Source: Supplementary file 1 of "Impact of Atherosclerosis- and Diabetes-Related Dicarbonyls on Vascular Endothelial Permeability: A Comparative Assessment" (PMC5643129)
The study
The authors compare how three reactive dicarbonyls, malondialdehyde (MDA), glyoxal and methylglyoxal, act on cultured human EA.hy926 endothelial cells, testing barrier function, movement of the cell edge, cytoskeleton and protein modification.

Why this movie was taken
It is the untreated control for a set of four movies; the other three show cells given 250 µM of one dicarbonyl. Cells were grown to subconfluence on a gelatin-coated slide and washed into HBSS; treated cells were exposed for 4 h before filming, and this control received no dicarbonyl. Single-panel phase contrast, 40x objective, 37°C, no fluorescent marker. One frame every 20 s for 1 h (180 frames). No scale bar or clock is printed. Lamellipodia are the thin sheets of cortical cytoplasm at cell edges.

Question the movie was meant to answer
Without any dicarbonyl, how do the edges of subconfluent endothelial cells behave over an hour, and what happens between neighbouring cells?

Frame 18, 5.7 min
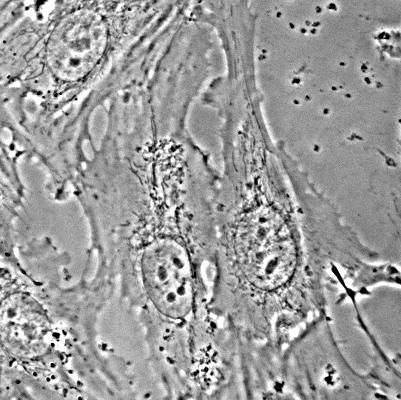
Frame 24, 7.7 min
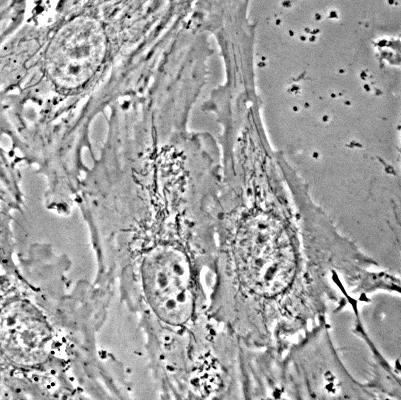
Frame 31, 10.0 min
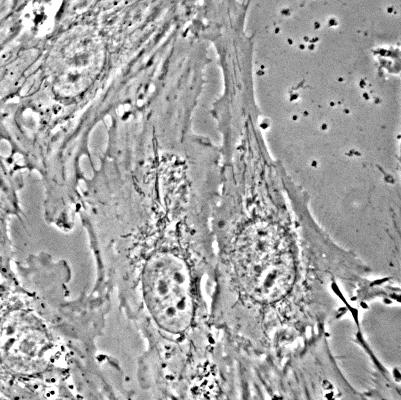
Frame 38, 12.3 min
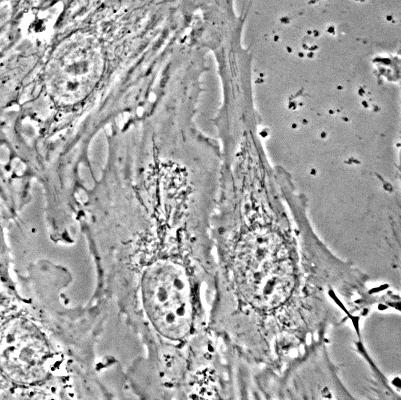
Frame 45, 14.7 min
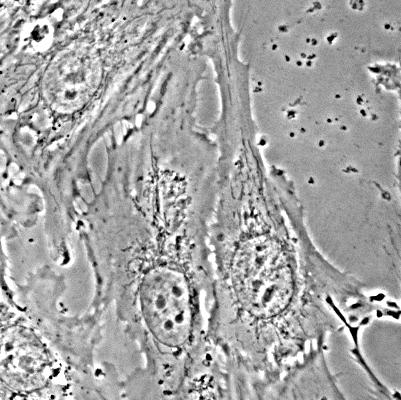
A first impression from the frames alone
A file of new holes opens one after another along an existing contact. Seen: at the start the close-up shows mainly two ovals. From about 5.7 min small bright openings appear above them, and by 11.7-17.0 min they form a row running up the border, separated by thin or dark partitions. The notes call this site quiet during the period. Inference: the contact is unzipping at discrete points, with strong attachments left as partitions, well before the ruptures described later. Alternatively, existing shallow gaps may simply have come into focus.

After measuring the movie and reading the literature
Row of gaps opens between two endothelial cells
Along one border between two untreated blood-vessel-lining cells, several small gaps at scattered points widen over about a quarter of an hour, leaving thin strands between them, some of which later break so that gaps merge.

The limits come first. This is one border in one movie, filmed without a junction, actin or force marker, so what holds or pulls the border cannot be tested here.

Untreated endothelial cells that have not yet filled the dish keep making and losing contacts. Between the upper-left and middle cells, once stage drift is removed using particles on the bare substrate, five bright spots beside two original ovals enlarge during the first 15 minutes. Four of the five exceed the 99th percentile of random positions; the lower one does not at the frame tested.

Focus was the main worry: the movie is blurred at 5.0 min, black at 5.3 min and brighter at 5.7 min, when the reader first saw holes. Yet two openings already grow before this, the step across it is 3-15 pixels, and three grow well afterwards. Refocusing flatters the topmost opening but does not make the row.

Two parts of the claim fail. The topmost opening is present in the first frame and the next by 1-2 min; and since the topmost is among the first, there is no march up the border.

A bright row is also not proof of opening. On the neighbouring border, a similar dashed row appears while a large gap closes. Here the case for opening rests on widening and merging: three of four upper openings widen, at 0.16-0.74 px/min, whatever line or threshold is used; the fourth gives no stable answer. Both boundaries shift toward the middle cell, the middle-cell side faster, while nuclei stay almost still. Strands then break near 19-20 min and three gaps merge, seen by eye. I infer retraction between surviving attachments; substrate retraction fibres and gaps already present below resolution remain possible.

One of three other movies, methylglyoxal, shows a similar set of gaps widening and merging. Its smooth gap-like area rises before a focus change, although its bright-pixel count does not. Glyoxal has a weak case and malondialdehyde nearly static partitioned gaps. One contact per movie is too few to compare treatments.

Figure 3 of the source paper shows the row, unmarked, at 13 and 26 min, and the text mentions transient contacts and unclosed gaps. Border retraction leaving discontinuous junctions within minutes is known (PMC2845098), as are bridged gaps (PMC9675837) and spontaneous gaps at two-cell borders (PMC6497229). The event is probably real and ordinary.

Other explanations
(1) Refocus at 5.0-5.7 min as whole cause (0.05): steps are small and 2 of 5 openings grew before it; it may exaggerate F. (2) Tiny pre-existing gaps enlarging rather than new holes in a sealed contact (0.5, compatible with the main explanation): F and C are present at or near the start; resolution cannot decide for D and E. (3) Bright row as an optical edge effect of apposed or closing cell borders (0.1): the middle/right border makes such a row while closing; against it here, 3 of 4 openings widen and 3 gaps merge into one large gap. (4) Thick ridges or vesicles (0.05): bright centres grey as they widen (E site about 86 at frame 48 to 19 at frame 90), but grey level of flat cell and substrate overlaps, so level alone is weak proof. (5) Overlapping lamellae sliding apart, with strands being retraction fibres on the substrate (0.2, not excluded). (6) HBSS or illumination stress: no control, untestable.

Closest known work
Nearest: PMC2845098 (opened at passages), HUVEC: discontinuous adherens junctions come and go within minutes, usually as one cell border retracts relative to the other, leaving finger-like protrusions. Same: retraction between retained points and time scale. Differs: fluorescent junction marker, cells plated at confluence. PMC9675837 (opened), HUVEC: post-rupture zones 'often formed intercellular bridges corresponding to punctate adherens junctions', gaps refill by actin protrusion; gaps about nine times likelier at vertices than two-cell borders. PMC6497229 (opened): spontaneous gaps at vertices and, less often, two-cell borders. PMC12454053 (opened): gap/JAIL cycles, but after TNF-alpha. PMC7815704 (opened): review; interrupted VE-cadherin on long contacts in growing cultures, spontaneous gaps closed by JAIL. Left as new: only a phase-contrast example in subconfluent EA.hy926 cells with several gaps on one border.

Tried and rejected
Refocus as sole cause. Sequential upward march. Whole-cell separation. Bright row as sufficient sign of opening: rejected by the closing border. Fixed-line kymograph: uninformative as openings leave the line. Bright-area tracking after about frame 45: fails as interiors grey and C/D merge. Grey level as gap test: not decisive. Edge slopes for E: unstable. Bright-pixel count in the MGO box: no rise. Smooth-area measure in MDA and GO boxes: not specific.

